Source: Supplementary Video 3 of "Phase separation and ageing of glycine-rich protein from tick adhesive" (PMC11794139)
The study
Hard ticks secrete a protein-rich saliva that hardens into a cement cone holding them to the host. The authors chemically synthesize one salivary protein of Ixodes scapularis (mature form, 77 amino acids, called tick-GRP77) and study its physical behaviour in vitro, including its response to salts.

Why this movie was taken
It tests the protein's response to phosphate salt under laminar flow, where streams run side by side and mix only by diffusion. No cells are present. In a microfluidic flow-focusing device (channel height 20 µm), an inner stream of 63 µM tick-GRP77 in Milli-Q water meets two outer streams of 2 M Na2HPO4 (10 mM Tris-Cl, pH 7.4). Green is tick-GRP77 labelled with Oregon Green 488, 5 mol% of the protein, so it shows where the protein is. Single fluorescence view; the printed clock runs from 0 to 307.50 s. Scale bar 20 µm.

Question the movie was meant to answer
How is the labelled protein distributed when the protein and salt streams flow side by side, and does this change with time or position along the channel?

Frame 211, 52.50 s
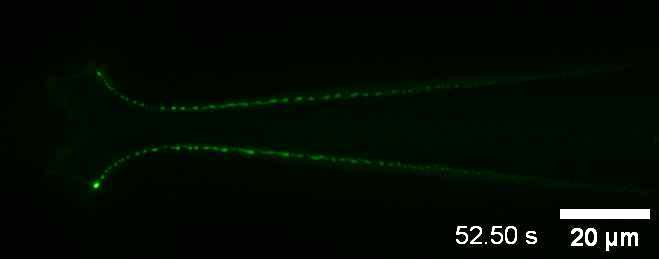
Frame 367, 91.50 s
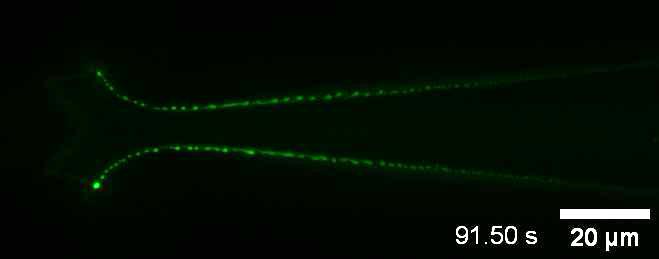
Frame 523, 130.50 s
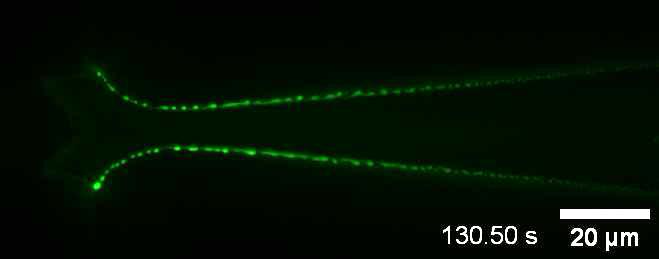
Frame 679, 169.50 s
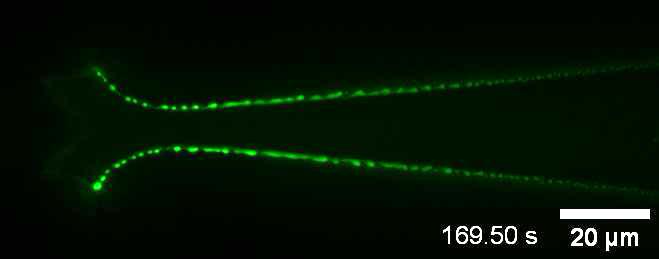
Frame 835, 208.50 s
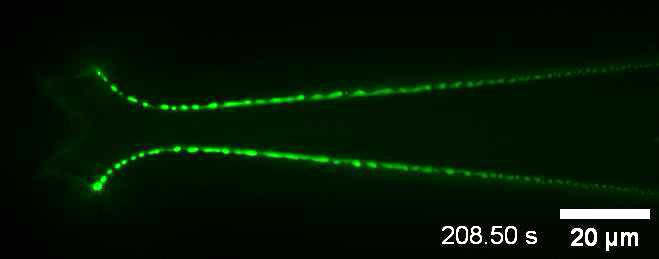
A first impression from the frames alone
Condensed protein forms a string of roughly evenly spaced assemblies instead of a smooth sheet. Seen: from 52.50 s each layer is a row of spots about 2 µm apart, and at the end the faint far-downstream ends still look finely and fairly regularly beaded. Established: diffusion between steady laminar streams should give a condensation zone that varies smoothly along the channel, so a spacing needs another cause. Inference: a thin thread of condensate touching a surface may break up by a capillary (Rayleigh–Plateau-like) instability, or each assembly may deplete protein around itself and so suppress nucleation nearby. If the spacing is real and tunable, it would report interfacial tension, viscosity or nucleation for this cement protein under flow. The main caution is that a thin line at a shallow slant sampled by pixels and compressed can look beaded. Beads on curved and level stretches, and their creep and merging, argue against this near the throat. They argue less strongly for the faint slanted ends.

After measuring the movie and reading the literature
Tick-protein beads line the salt boundary
Where a tick-saliva protein stream meets salty water, the protein collects as a row of tiny, almost stationary blobs; their fairly even spacing does not need a special spacing mechanism, because growing drops that merge when they touch would give it too, but the cause was not tested.

What could not be tested comes first. There is one run of one device, with no change of flow, concentration or camera angle, so the cause of the spacing stays inferred.

What is seen is solid near the throat. When the tick protein meets strong phosphate, both boundaries (2 of 2) become rows of separate spots, and the published stills show the same beads. A synthetic smooth line put through the same sampling and compression gave much weaker ripple there. The faint far ends are unsafe at first; at the end they exceed the control, but one of the two locks to the video's 8-pixel grid.

Three parts of the first reading need changing. The beads do not start at 52.5 s: 20 and 25 peaks are present at 3.75 s, and the step at 52.5 s looks like a video refresh. The spacing is not fixed at 2 um; mid-channel it grows from 2.2-2.5 to 4.6-5.1 um, while young far ends show about 1.9 um. Evenness is modest: 14 of 16 measurements, repeats of four segments, fall below the random range, and two do not.

The spots creep only 0.002-0.003 um/s, mostly downstream. Of 128 tracks, 49 end early; 21 of these approach a neighbour, but 18 end beside one without approaching. Some losses may therefore be gaps filled by growth, blur or saturation rather than fusion. Mid-channel almost no new tracks appear (1 of 30), while downstream 44 of 59 are new.

The most economical account is drops that seed on the wall, grow and join. A simulation with random seeding gives comparable evenness, with chosen rather than fitted parameters. So a special wavelength is not required. It is not excluded either. At the far ends a faint, smoother line precedes clear beads, which favours thread break-up unless haze or poor resolution hides early beads. Bead number near the upper throat hardly changes for 250 s, and spacing rises weakly with brightness; both count against a simple merging model. I put growth and merging at about 65% and thread break-up at about 15%.

The paper already says that droplets form at once at the interface, stick to the walls and grow, and Fig. 4c shows the beads. It gives no spacing in what I read. The nearest other work opened, spider-silk protein in laminar flow (PMC10789810), reports wall droplets with partial fusion. Only the measurements are new, so interest is low.

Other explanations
1. Capillary (Rayleigh-Plateau-like) break-up of a thread, about 15%. For: far-end contrast rises after a faint smoother line is visible; the paper's 42 Pa s and 46 uN/m imply break-up within several seconds for a 0.6-um free thread (my estimate); filaments on solids do this (PMC8046813); tails in Fig. 4e look uneven. Against: at arc 2-80 um spots are present at 3.75 s; one joined upper stretch (n=1, 29.5-34.5 um) stays low in contrast (CV 0.045-0.10) for 250 s, though pinning or blur could hide break-up.
2. Depletion around each drop suppressing neighbours, about 10% as main cause. For: 14 of 16 CVs below random. Against: merging alone gives the same evenness. No test separates them.
3. Pixel or codec artefact, <2% as the whole explanation: fails at arc 2-80 um and the published stills show beads. It does account for the 52.5 s step and taints the far ends.
4. Flow pulsation or other shared template, about 3%: upper and lower uncorrelated.
Remainder about 5%: unknown, e.g. wall defects that pin drops.

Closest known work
PMC11794139 (source, opened): same run; droplets form at the interface, stick to walls and grow, beads visible in Fig. 4c. Left as new: only the measured spacing, creep and counts.
PMC10789810 (opened at passages), nearest other work: spidroin meets kosmotropic salt in laminar flow; droplets cover the channel wall with partial fusion and wetting. Differs: other protein, wall-wide deposit; in the passages read no row or spacing.
PMC6959270 (opened at passages): TPX2 coats microtubules evenly, then beads up, 'potentially' Rayleigh instability. Same look; there a smooth coat clearly comes first.
PMC8046813 (opened at passages): ring filaments on solids break up by Plateau-Rayleigh, with pinning; simple liquid.
PMC13159163 (abstract only): condensate nucleation rates in microfluidics.

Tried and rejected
Pixel-stair aliasing and codec grid: rejected for arc 2-80 um; not rejected for early far ends, and one late far end locks to the grid. Shared pulsation: null. Onset at 52.5 s: rejected as a coding refresh. Spacing-brightness scaling: weak, against a simple growth law. 'All lost beads are mergers': rejected, 21 of 49 only. 'Spots first everywhere': not supported at 80-125 um. A selected wavelength: not required, not excluded. Videos 1 and 4: no co-flow; Video 2 decoded, not viewed.

